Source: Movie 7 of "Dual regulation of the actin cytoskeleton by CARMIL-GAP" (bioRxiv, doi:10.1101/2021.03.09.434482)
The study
CARMIL proteins are scaffolds that regulate Capping Protein, which caps actin filament barbed ends. CARMIL-GAP also contains a GAP domain for Rho-related GTPases. The authors made Dictyostelium knockout lines (M1 and M2, from strain AX3) and tested actin-dependent behaviours such as phagocytosis, streaming and cell motility.

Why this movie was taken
It is one of three matching movies (wild type, M1, M2) used to measure random motility. This one shows M1 knockout cells, starved at high density on black filters to "ripple stage" (about 5 h), harvested, and allowed to attach at low density on chamber slides. Single panel, transmitted-light view, no fluorescent marker. Red numbers label individual cells and red tracks are overlaid path plots of cell centroids, not a stain; whole paths are already drawn in the first frame. Images every 15 s for about 15 min, played at 30 fps; printed clock (min:s) runs 00:00 to 14:45. No scale bar in the frames.

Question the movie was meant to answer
How do ripple-stage cells lacking CARMIL-GAP move, how far and how fast, and what shapes do they have?

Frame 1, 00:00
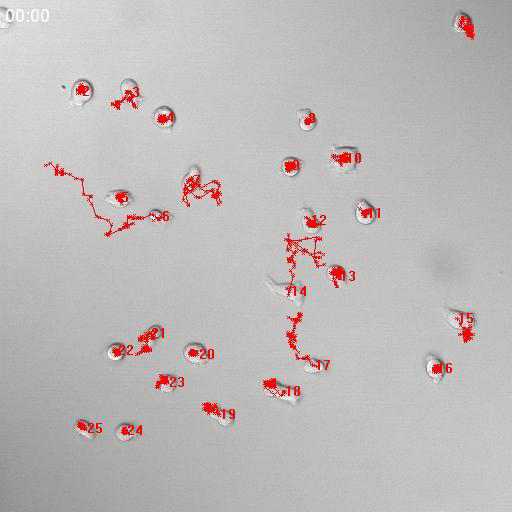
These are Dictyostelium amoebae about 5 h into starvation, when they are switching from solitary feeding to cAMP-guided aggregation. Such cells normally crawl by polymerising branched actin at the front into pseudopods, gripping the substrate, and contracting the rear with myosin II; by ripple stage wild-type cells are typically becoming elongated and polarised. Capping Protein limits filament growth by blocking barbed ends, while Rac-family GTPases decide where actin assembles. CARMIL-GAP touches both controls, so the knockout tests whether a cell without it can still build a front and hold it long enough to travel. Spread thinly, the cells have few neighbours to relay cAMP, so the movie mainly probes self-driven motility.

At the start the M1 population is mixed and mostly poorly polarised. Many cells are rounded or compact (4, 9, 20, 22), cell 10 has small projections on several sides, and only a few, such as 14 and 15, are drawn out with a tapering end. The paths, already plotted for the whole recording, forecast that most cells will jiggle in place, while 6, 14 and 17 travel several cell lengths, with turns, and 7 loops close to its start. In the matching wild-type movie most cells already start elongated or branched and all but a few paths run on for several cell lengths, whereas the second knockout line, M2, looks like M1. Losing CARMIL-GAP is therefore the likely cause; whether it acts through weak polarity or poor adhesion is open.

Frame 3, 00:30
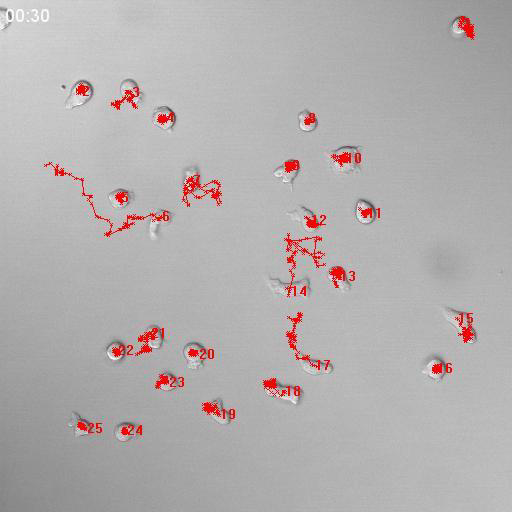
Within 30 s several compact cells push out protrusions while their bodies stay almost in place, so cells lacking CARMIL-GAP can still drive membrane outward. Cell 9 goes from round to lobed, with a thin extension that could be a filopodium or a retraction fibre. Cell 2 draws out a broad lobe, cell 20 a ruffled one and cell 25 a ragged edge. Branched actin assembly probably powers most of these, though smooth lobes could begin as pressure-driven blebs, which 15 s sampling cannot exclude.

Protrusion is not yet becoming travel. Cell 15 lengthens as its rounded end advances while its narrow end stays put, suggesting the rear has not released. Cell 14 swaps the lobe at its broad end for one in another direction, and 5 and 8 withdraw extensions. Cell 6's new arm is blurred at 15 s and sharper by 30 s, so it probably formed above the substrate and then came down. The roundness of cells like 9 was therefore transient, pointing to trouble stabilising or gripping with a front rather than making one.

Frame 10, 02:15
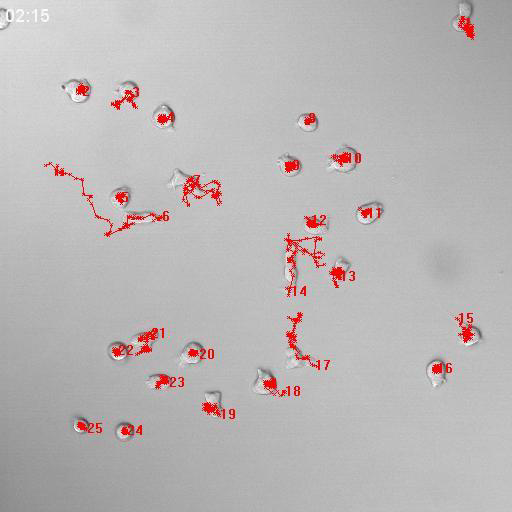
A few cells now settle on one front and begin to travel, while many others lose their protrusions and round up. Cell 14 starts with projections on several sides, pushes a forked lobe one way, then abandons it for the opposite direction. By 02:00 it is a slender, elongated cell that has shifted along its path. Cell 6 likewise withdraws its first arm by about 00:45 and sends a new one toward cell 5; this arm is blurred at 01:45, probably lifted, abuts cell 5 at 02:00 and has swung aside by 02:15. Cell 18 grows a lobe at one end until 01:30, then opens a front at the other end and pulls the old lobe in by 02:00. Competing fronts probably draw on the same Rac signals and actin, so one must win before the cell can polarise. These knockout cells can do this, but only after false starts.

Cells 9, 12 and 25 retract their extensions without following them. Cell 15 does follow its front: its body moves forward by more than half a cell diameter while its tail thins to a faint strand, so its rear can release, probably through myosin II contraction. It then becomes compact and the step ends, which again makes keeping a front look like the weaker part. Cells 4, 22 and 24 scarcely move.

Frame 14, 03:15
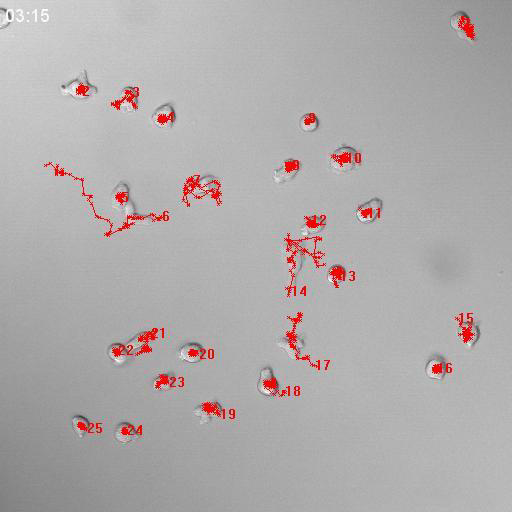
The more active cells now turn by replacing one front with another, so reshaping does not give a steady heading. Cell 7 draws in its forked lobe by 02:45 and opens a new front on the opposite side by 03:15, while its thick body stays almost where it was. Much of its looping path at this stage therefore records lobes coming and going, not crawling. Cell 17 swings from a sideways extension into an elongated shape along its path, advances, then spreads lateral lobes, probably rival actin-rich fronts. Cell 14 pushes its wider end onward while a thin tail lags, consistent with slow detachment or contraction at the rear.

Cell 6's front bends to meet cell 5 again while its tail trails, and cell 21 stretches a thin front to cell 22. Local cAMP could attract them, but chance contact is equally possible.

Elsewhere, cell 13 withdraws its rounded lobe, cell 19 trades one lobe for another on its opposite side, and cell 1 pulls in a broad lobe and starts a front on its far side. Cell 2 sprouts several projections without leaving its spot. These cells strengthen the case for unstable fronts rather than absent protrusion, although poor grip could contribute.

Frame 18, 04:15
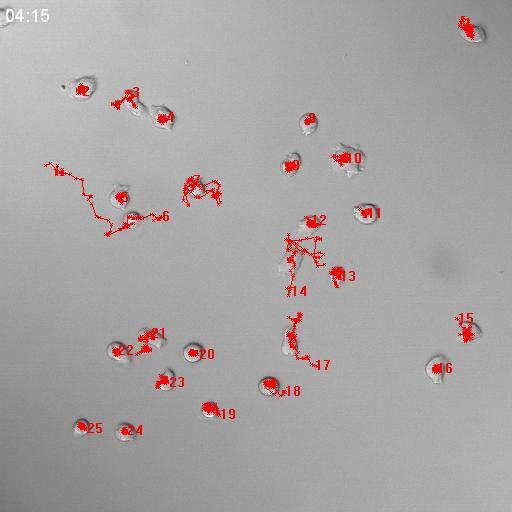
Cells are giving up fronts again, and two of the cells that do so had reached a neighbour. Cell 6 keeps its front against cell 5 until about 03:30, then pulls away, contracts, briefly stretches the other way and is compact again by 04:15. Cell 21 releases cell 22 and rounds up before spreading a lobe on its far side. These retreats weaken the idea that cell 6 was drawn to cell 5 by cAMP, although cell 3 now stretches almost to cell 4.

Collapse can be quick: cell 18 holds a blunt lobe through 03:45 and has lost it 15 s later, probably as cortical myosin II tension overtakes actin assembly. Cells 9 and 19 also round up, while cell 10 does the reverse, sprouting ragged projections on several sides without choosing one. Cell 17 resolves its rival lobes into one elongated body. Cell 14 spreads a thin, faint sheet sideways, but its body barely follows, so even a mover can stall when a new front fails to carry it.

Cell 1 is the exception: it elongates along its new front, and its body and rear follow by about a cell diameter by 04:15. One complete crawling step is thus possible even in a cell that otherwise stays near its spot.

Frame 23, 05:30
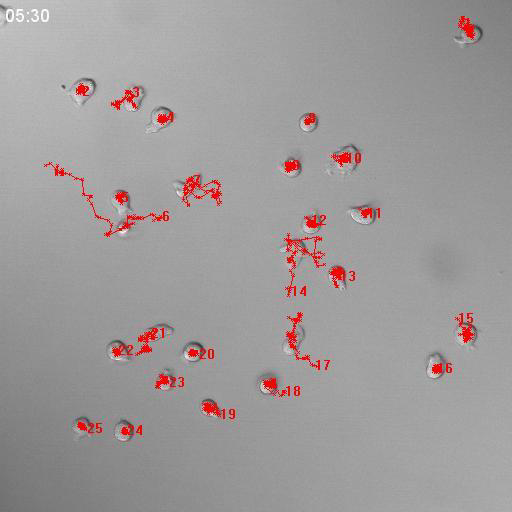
The knockout cells keep extending fronts that their bodies do not follow. Cell 14 holds its thin sideways sheet until 05:15, forked at 04:45, and by 05:30 has drawn it in and contracted toward cell 12. A front can therefore last at least a minute and still not pull the cell, so short front lifetime alone does not explain the stalling. Weak grip or poor coupling to rear contraction probably contributes. Cell 7 likewise extends a lobe, keeps it for about 45 s, then replaces it with one on another side. Cell 19's ragged extension is gone within about 30 s.

Cell 21 does better, turning its lobe into a slender, polarised body pointing away from cell 22. Cell 17 rounds up, then starts a new lobe roughly where its path continues.

Cells 5 and 6 touch again, with cell 5 stretching toward 6, while cell 3 releases cell 4 by 05:15. Such contacts do not build into a stream here. Cell 20 stays round.

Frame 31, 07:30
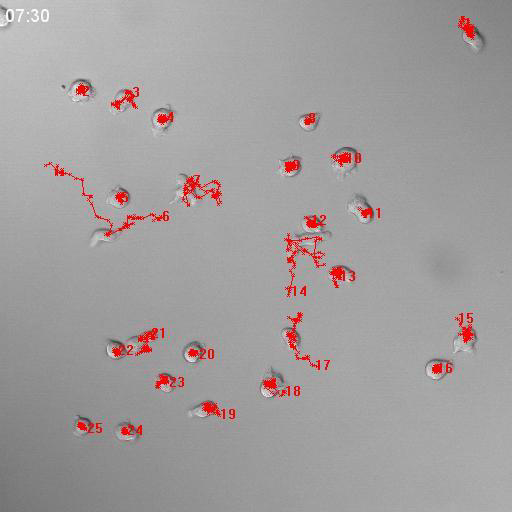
The migrating cells again change direction by making new fronts, and cell 6 turns only the last of several reversals into real travel. From 05:45 to 06:45 its front points first one way, then the opposite way at 06:00 while still close to cell 5, then back again by 06:30. At 07:00 the cell is stretched with an end on each side; by 07:15 one end has won and the other has been drawn in. By 07:30 its body has shifted more than a cell diameter, so a cell without CARMIL-GAP can still couple a front to body movement.

Cell 14 shows how costly a false start can be. Its arm is blurred at 06:30 and sharp and about a cell length long by 06:45, probably having grown free of the substrate. Within 30 s the cell has withdrawn it and stretched sideways alongside cell 12. Poor anchorage of the arm could explain its loss, though a rival front, perhaps Rac-driven, may simply have won.

Cell 21 collapses its slender front and re-extends toward cell 22, the neighbour it left. Cell 7 follows a long lobe briefly, then frays into several projections. Cell 17 draws in its new lobe. Cells 9 and 18 roughen after looking round for minutes, but both also carried blurred lobes in that time (9 at 06:15, 18 until about 06:30), so they were probably protruding off the substrate and not resting. Cell 20 stays round.

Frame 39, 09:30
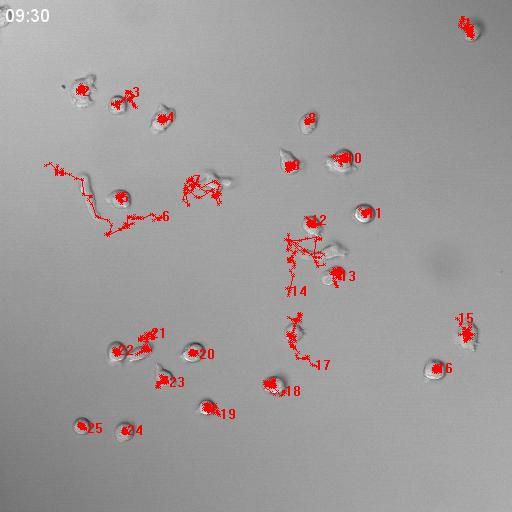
Cell 6 now finds a lasting direction, after one more contest between fronts. It draws in its old front by 08:15, starts a new one on the side toward cell 5 without touching it, and is elongated by 08:30. At 09:00 it has two branches; by 09:15 one has been absorbed and the other leads a slender body that advances along its path past cell 5 through 09:30. In wild-type starved cells, about a tenth of pseudopod splits are such Y-shapes, with one arm retracted (PMC2668753). Polarity and coordinated rear retraction are therefore possible without CARMIL-GAP, though uncommon here.

Cell 14 also converts an arm into movement. The arm is blurred until 08:30, probably lifted off the substrate. By 08:45 the cell is sharply outlined and stretched toward cell 13, and its body follows to reach it. It then pulls back and spreads a broad front in another direction. This success after apparent touchdown fits anchorage being limiting, but doesn't prove it. Cell 13 bulges a smooth lobe, possibly a bleb.

Cell 7 crosses back over its own path and ends with a forked front. Cell 17 withdraws a sideways lobe within about 45 s, and cell 9 replaces a side lobe with a pointed one elsewhere. Cell 3 follows its lobe a short way before rounding up, and cells 11 and 25 round up without travelling, so most cells still lose their fronts.

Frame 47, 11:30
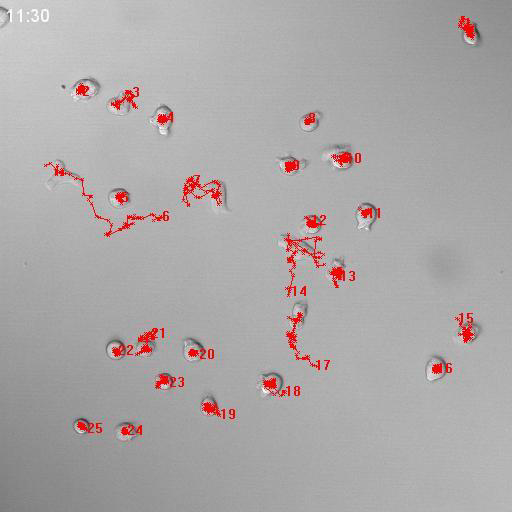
Cell 6 loses its shape only briefly and keeps its heading. By 09:45 its slender body has contracted into a compact cell, but 15 s later it is stretched out again along the same line, and through 10:45 it advances along its path. A front-rear asymmetry, perhaps in Rac activity or rear myosin II, may have outlasted the collapse, though re-extension by chance is possible. By 11:30 its front has spread and forked, so competing fronts return even in the best traveller.

Cell 7 lengthens its forked arm at 09:45, withdraws it by 10:15, and from 10:45 builds a long front roughly at right angles. Cell 14 reverses, stretching away from cell 13 back past cell 12. Cell 17 now advances about a cell length along its path, contracting at 10:30 and then extending again.

Cell 10 pushes out a broad blurred lobe from about 10:30 to 11:15, probably lifted off the substrate, and its body does not follow. Cell 21 lets go of cell 22 again and becomes compact. Cell 20, mostly round until now, pushes out a lobe, cell 11 grows a forked one, and cell 9 sprouts opposing projections, while cells 2 and 15 withdraw theirs. None of these five travels, so activity still exceeds displacement.

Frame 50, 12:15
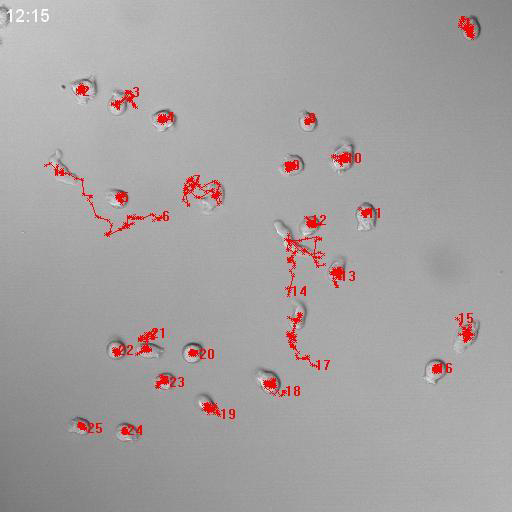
Cell 6 resolves its forked front: one branch is drawn in and by 12:15 the other leads a slender body bent onto a new heading. This fits the idea that rival fronts compete, perhaps for Rac activity and actin, and that a turn can come from one branch winning rather than from the whole cell collapsing.

Cell 14 moves its front faster than its rear. Its front extends past cell 12 by 12:00 and within 15 s swings to a new direction. The rear narrows, but a strip of the body still lies back along the line toward cell 13 at 12:15. The cell therefore pivots around a rear that has not fully let go, through strong attachment or weak contraction. Cell 7 loses its long arm by 11:45 and replaces it with a broad lobe, while cell 17 bends its front with little advance.

Cell 20 is round again by 12:00, and cells 4 and 9 also withdraw projections. Meanwhile cells 15, 21 and 25 extend new ones, with cell 21 again pointing away from cell 22. Their bodies barely shift, so protrusion continues without travel.

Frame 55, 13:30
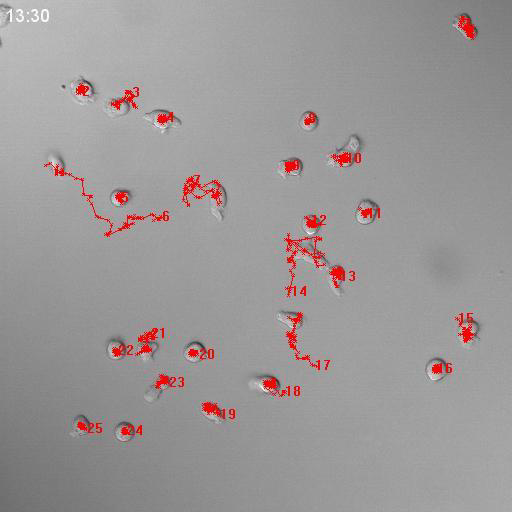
Cell 14 again trades one front for another. Its arm past cell 12 lengthens by 12:30 but is gone by 13:00, leaving a compact body, and by 13:30 the cell stretches back to cell 13. The body hardly followed that arm, so weak anchorage or a rival front could explain its loss. Cell 13 meanwhile loses its lobe facing cell 14 and extends on the far side; contact may have shifted its protrusion, but the timing may be coincidence.

Cell 6 swings its slender body onto the last stretch of its path, then shortens abruptly between 13:15 and 13:30, probably through cortical contraction. Cell 7 narrows its broad lobe into a tapered front, while cell 17 replaces its front with a sideways one.

Cell 23 grows a lobe joined by a narrow neck from 12:45, and cell 10 keeps a similar one, yet neither body follows. These fronts persist, so linking them to grip and rear contraction seems limiting too. Cells 16, 20 and 24 withdraw theirs and round up.

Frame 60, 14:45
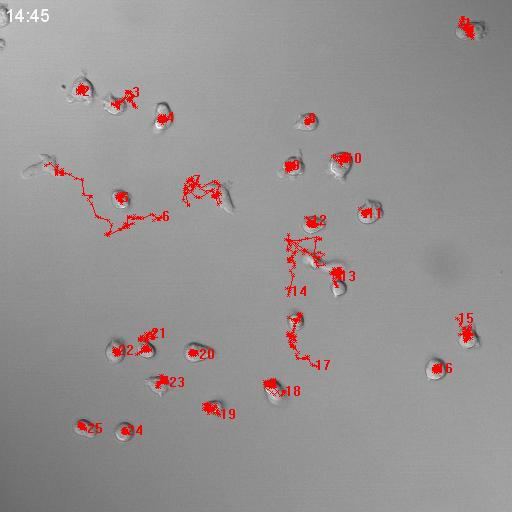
Cell 6 collapses and re-polarises once more, this time less directly. A blurred lobe shows on its opposite side at 13:45, the cell is compact at 14:00, starts a front the other way by 14:15 and is stretched out by 14:30, broadly continuing outward along its path. By 14:45 it has forked. Because it first tried another side, this recovery adds little support for a front-rear bias that outlasts the collapse, and the fork shows that rival fronts still return.

The lobes of cells 10 and 23, which looked persistent, give way to ragged edges by 14:00 without their bodies following. Cell 17 loses its sideways front within 15 s and stays round, probably because cortical contraction overtakes actin assembly. Cell 18's blurred, probably unattached lobe is gone by 14:15, replaced by one in another direction. Cell 14 reshapes its front against cell 13 without moving past it, and cell 7 stays long with little advance.

Cell 20 grows a lobe again, while 16 and 24 stay largely round. Without CARMIL-GAP, these cells protrude readily but seldom turn fronts into sustained travel. Most wild-type cells in the matching movie do travel and M2 cells mostly do not, so losing the protein probably causes the defect.

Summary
Dictyostelium crawls by assembling branched actin into a front, gripping the substrate and contracting its rear with myosin II. CARMIL-GAP, lost here, is positioned to link actin capping with Rho-family GTPase control of that front. At 00:00 most of these M1 cells are compact, yet by 00:30 several protrude, so loss of the protein does not abolish protrusion. From then on most extend and withdraw fronts while their bodies stay nearly in place. Cell 14 keeps a sheet for about a minute, until 05:15, without following it.

Cells 6, 7, 14 and 17 do travel, turning largely by replacing one front with another. Cell 6 alternates fronts until 07:00, commits by 07:15–07:30, rebuilds its front and resolves a fork at 09:00–09:15, then stays slender through 09:30. It twice compacts and re-extends (09:45–10:00, 14:00–14:30). Some other cells complete single steps (15 by 02:15, 1 by 04:15), so rear release works. Cell 14 swings its front at 12:00–12:15 while part of its rear stays behind. Contacts form and break without building a stream, whereas wild-type cells in the matching movie gather into small clusters.

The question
Largely answered. Ripple-stage M1 cells mostly jiggle. Cell 6 goes farthest, ending roughly six cell diameters from its start. Cells 14 and 17 end about two to three away, and cell 7's looping path takes it only one to two. Most of the 25 cells shift by about one diameter or less. Cell 6 therefore averages under half a diameter of net displacement per minute; absolute speed needs a scale. Shapes are mainly round, lobed or ragged (00:00, 03:15), with elongation brief and uncommon (cell 6 at 07:30 and 09:30; cell 7 at 14:45). In the matching wild-type movie most cells are elongated or branched and all but a few paths run for several cell lengths, while M2 paths are mostly short and its cells compact, as in M1. Two independent lines agreeing makes loss of CARMIL-GAP the likely cause. These are single fields, and the rescue with GFP-CARMIL-GAP in the paper's movie list was filmed for streaming, not random motility.

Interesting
1. Some fronts persist without pulling the body (cell 14 until 05:15; cells 10 and 23 around 13:30), and several arms look lifted off the substrate. Weak anchorage or poor coupling to the rear could limit travel. Losing fronts is not abnormal in itself: wild-type 5 h cells lose about 40% of their pseudopods, and each grows for only about 12 s (PMC2668753), so 15 s sampling misses many. Moderately sure of the pattern, unsure of the cause. Test with faster imaging, interference reflection or TIRF microscopy, stickier substrates, and labelled actin and myosin II.

2. Cell 6 twice resumes its general heading after compacting, within 15 s the first time, but the second time only after a lobe on the opposite side. A front-rear bias may outlast cell shape. Low confidence, from one cell and two unequal events. Test by comparing headings before and after collapse in many cells against chance, while imaging active Rac and myosin II.

3. A few cells travel while neighbours of the same line stay put. They may differ in developmental progress, adhesion or cell-cycle stage. Confident of the difference over 15 minutes, not that it is lasting. Round outlines need not mean rest, since cells 9 and 18 carried blurred, probably unattached lobes before roughening by 07:30. Test with longer tracking, z-stacks, and developmental reporters such as csaA or carA.

